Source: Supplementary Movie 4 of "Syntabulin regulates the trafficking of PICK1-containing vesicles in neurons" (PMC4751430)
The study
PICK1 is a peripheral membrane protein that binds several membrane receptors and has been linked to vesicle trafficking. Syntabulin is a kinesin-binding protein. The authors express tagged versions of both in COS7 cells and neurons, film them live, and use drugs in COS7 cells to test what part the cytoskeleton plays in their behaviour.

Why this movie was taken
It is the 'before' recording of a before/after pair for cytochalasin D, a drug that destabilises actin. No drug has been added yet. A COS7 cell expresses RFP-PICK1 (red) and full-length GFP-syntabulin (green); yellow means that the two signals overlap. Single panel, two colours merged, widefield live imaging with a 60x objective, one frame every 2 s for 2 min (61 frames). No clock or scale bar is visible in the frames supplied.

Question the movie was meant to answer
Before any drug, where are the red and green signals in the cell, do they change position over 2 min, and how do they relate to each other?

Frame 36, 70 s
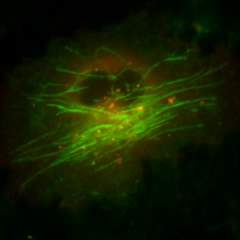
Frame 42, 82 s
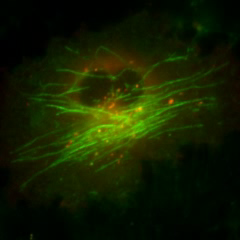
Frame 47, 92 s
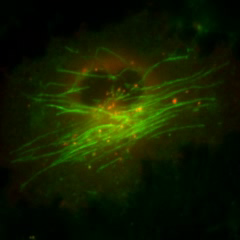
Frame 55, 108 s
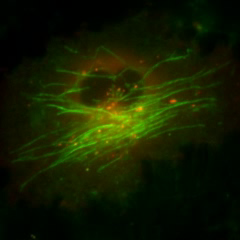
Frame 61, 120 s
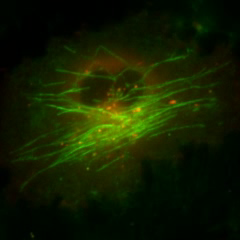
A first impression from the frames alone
PICK1 puncta sit like match heads on the tips of a fan of short syntabulin stubs. Seen: by 92-120 s about four or five PICK1-containing puncta form an arc, and short syntabulin segments run from several of them back toward the perinuclear cluster. A few stubs with one or two puncta are already there at 0 s, so the fan fills up rather than appearing from nothing. The puncta are nearly static for about 28 s while cargo elsewhere keeps moving. Inference: cargo may be held at filament ends in a nuclear groove, or the stubs may be filaments climbing through focus, or syntabulin-coated membrane tubules capped by PICK1. The notes describe the gathering but not this tip arrangement. A widefield projection of puncta beside filaments could imitate it.

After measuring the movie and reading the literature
Vesicles parked beside short microtubule stubs near nuclei
In one cell, five small protein-carrying spots gather in an arc beside short green strands between two nuclei, but only two of the five clearly sit at strand ends, which chance placement on those strands could give, so ordinary cargo pausing is the likeliest reading.

The tests that would decide this, a z-stack and tubulin or end markers, cannot be run on these movies, and the count does not favour a special arrangement: 2 of 5 spots, in one cell, are clear strand ends.

Between the two nuclear shadows a small group of PICK1 spots does gather beside short strands of syntabulin. Averages of the last 30 s show five spots in a rough arc, and strands below them rooted on an oblique filament. Drift, saturation and frame repeats do not explain it.

The brightest spot, A, ends its strand, and B does so at every threshold. D and C depend on the threshold, and E lies along a vertical strand that continues past it with no red cap. Measured blindly, three of six and then one of five spots look like ends, against 34% and 23% of points on the strands in the same area. Against my reading, both spots present in the first 16 s scored as ends (P = 0.053). The test is weak: it is perfect on synthetic filaments but recognises only 35% of real skeleton endpoints.

The spots have separate histories. A stays for 61 of 61 frames. C comes from the left and B from the right. D slides outward about 1.2 um, red and green together, and B leaves in the last frame. Fan spots wander less than other long-lived tracks (P = 0.04), which also counts against me, though step size does not differ significantly (P = 0.16).

B tests whether a membrane tubule grows behind a spot. Part of its strand was there beforehand, and most of the green gained on arrival is centred on the spot. A small excess in green and red lies toward the base, so a thin thread is not ruled out. After cytochalasin D a strand at the same place stands without a cap. None of five other movies opened showed a comparable fan, three of them viewed only at whole-frame size.

The likeliest reading is ordinary PICK1-syntabulin vesicles pausing on or near syntabulin-coated filaments, with focus and projection making the fan. Filament identity, depth and the cause of pausing are inference. The paper reports such vesicles beside microtubule bundles, and Fig. 3C shows this cell without describing the arrangement. Vesicle pausing at microtubule ends is already known in axons. What remains new is the description of one arc.

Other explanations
1. Cargo held at true filament ends (about 17%). For: A and B are good apparent ends, 2/2 early (P = 0.053), lower wandering (P = 0.04); pausing at microtubule ends is known (PMC7873188). Against: late counts are within chance, E is along a filament, C and D are threshold-dependent. Five puncta give little power, so the chance result does not exclude it.
2. Syntabulin-coated membrane tubules capped by PICK1 (about 5%). For: PICK1 has a membrane-binding BAR domain (a check abstracts); a small green and red excess lies on the base side of B and green midway along its strand rose from about 71 to 80. Against: much of B's strand preceded B, and the gain is mostly centred on B; the vertical strand has no cap. Not excluded for A, whose strand is there from frame 1.
3. Image artefact: drift, saturation or compression (about 3%). Against: drift 0.25 px or less, no saturation; the structures persist in independent averages. Channel registration was not separately calibrated.

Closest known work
Nearest: PMC4751430 (opened, source): same cell and proteins, PICK1-syntabulin puncta moving beside microtubule bundles; no end analysis. PMC7873188 (opened passages): synaptic vesicle precursors pause at microtubule ends in C. elegans axons; pauses over 1 s are rare there and ends are inferred from repeated pauses, whereas here two spots stay tens of seconds at unproved ends. PMC2749942 (opened passages): in COS cells single KIF17 and KIF1A motors linger at growing plus ends; motors, not PICK1 vesicles. PMC7710357 (opened passages): Rab6 vesicles reach microtubule plus ends through KIF5B and KIF13B; no perinuclear fan in the passages read. PMC7090928 (abstract only, not opened): membranes pulled by microtubule ends. Left as new: only the description of this one arc, with 2 of 5 spots at clear apparent ends. Searches: checks.

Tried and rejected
A random-position null includes empty space; replaced with strand-skeleton positions. Hand-picked filament ends as a positive control failed (1 of 5 points scored) because my coordinates missed the filaments; replaced with synthetic filaments and real skeleton endpoints. Across the whole cell before the drug, puncta near filaments scored as tips in 6/28, 9/31 and 5/24, against 13-14% of skeleton pixels; after cytochalasin D 2/27 and 3/31 against 10-11%. This leans toward tips before the drug, but I claim no enrichment, because puncta carry green signal that alters the score and the windows are not independent. Growth of a thread behind B, suggested by the kymograph, is mostly but not wholly explained by B's own signal.

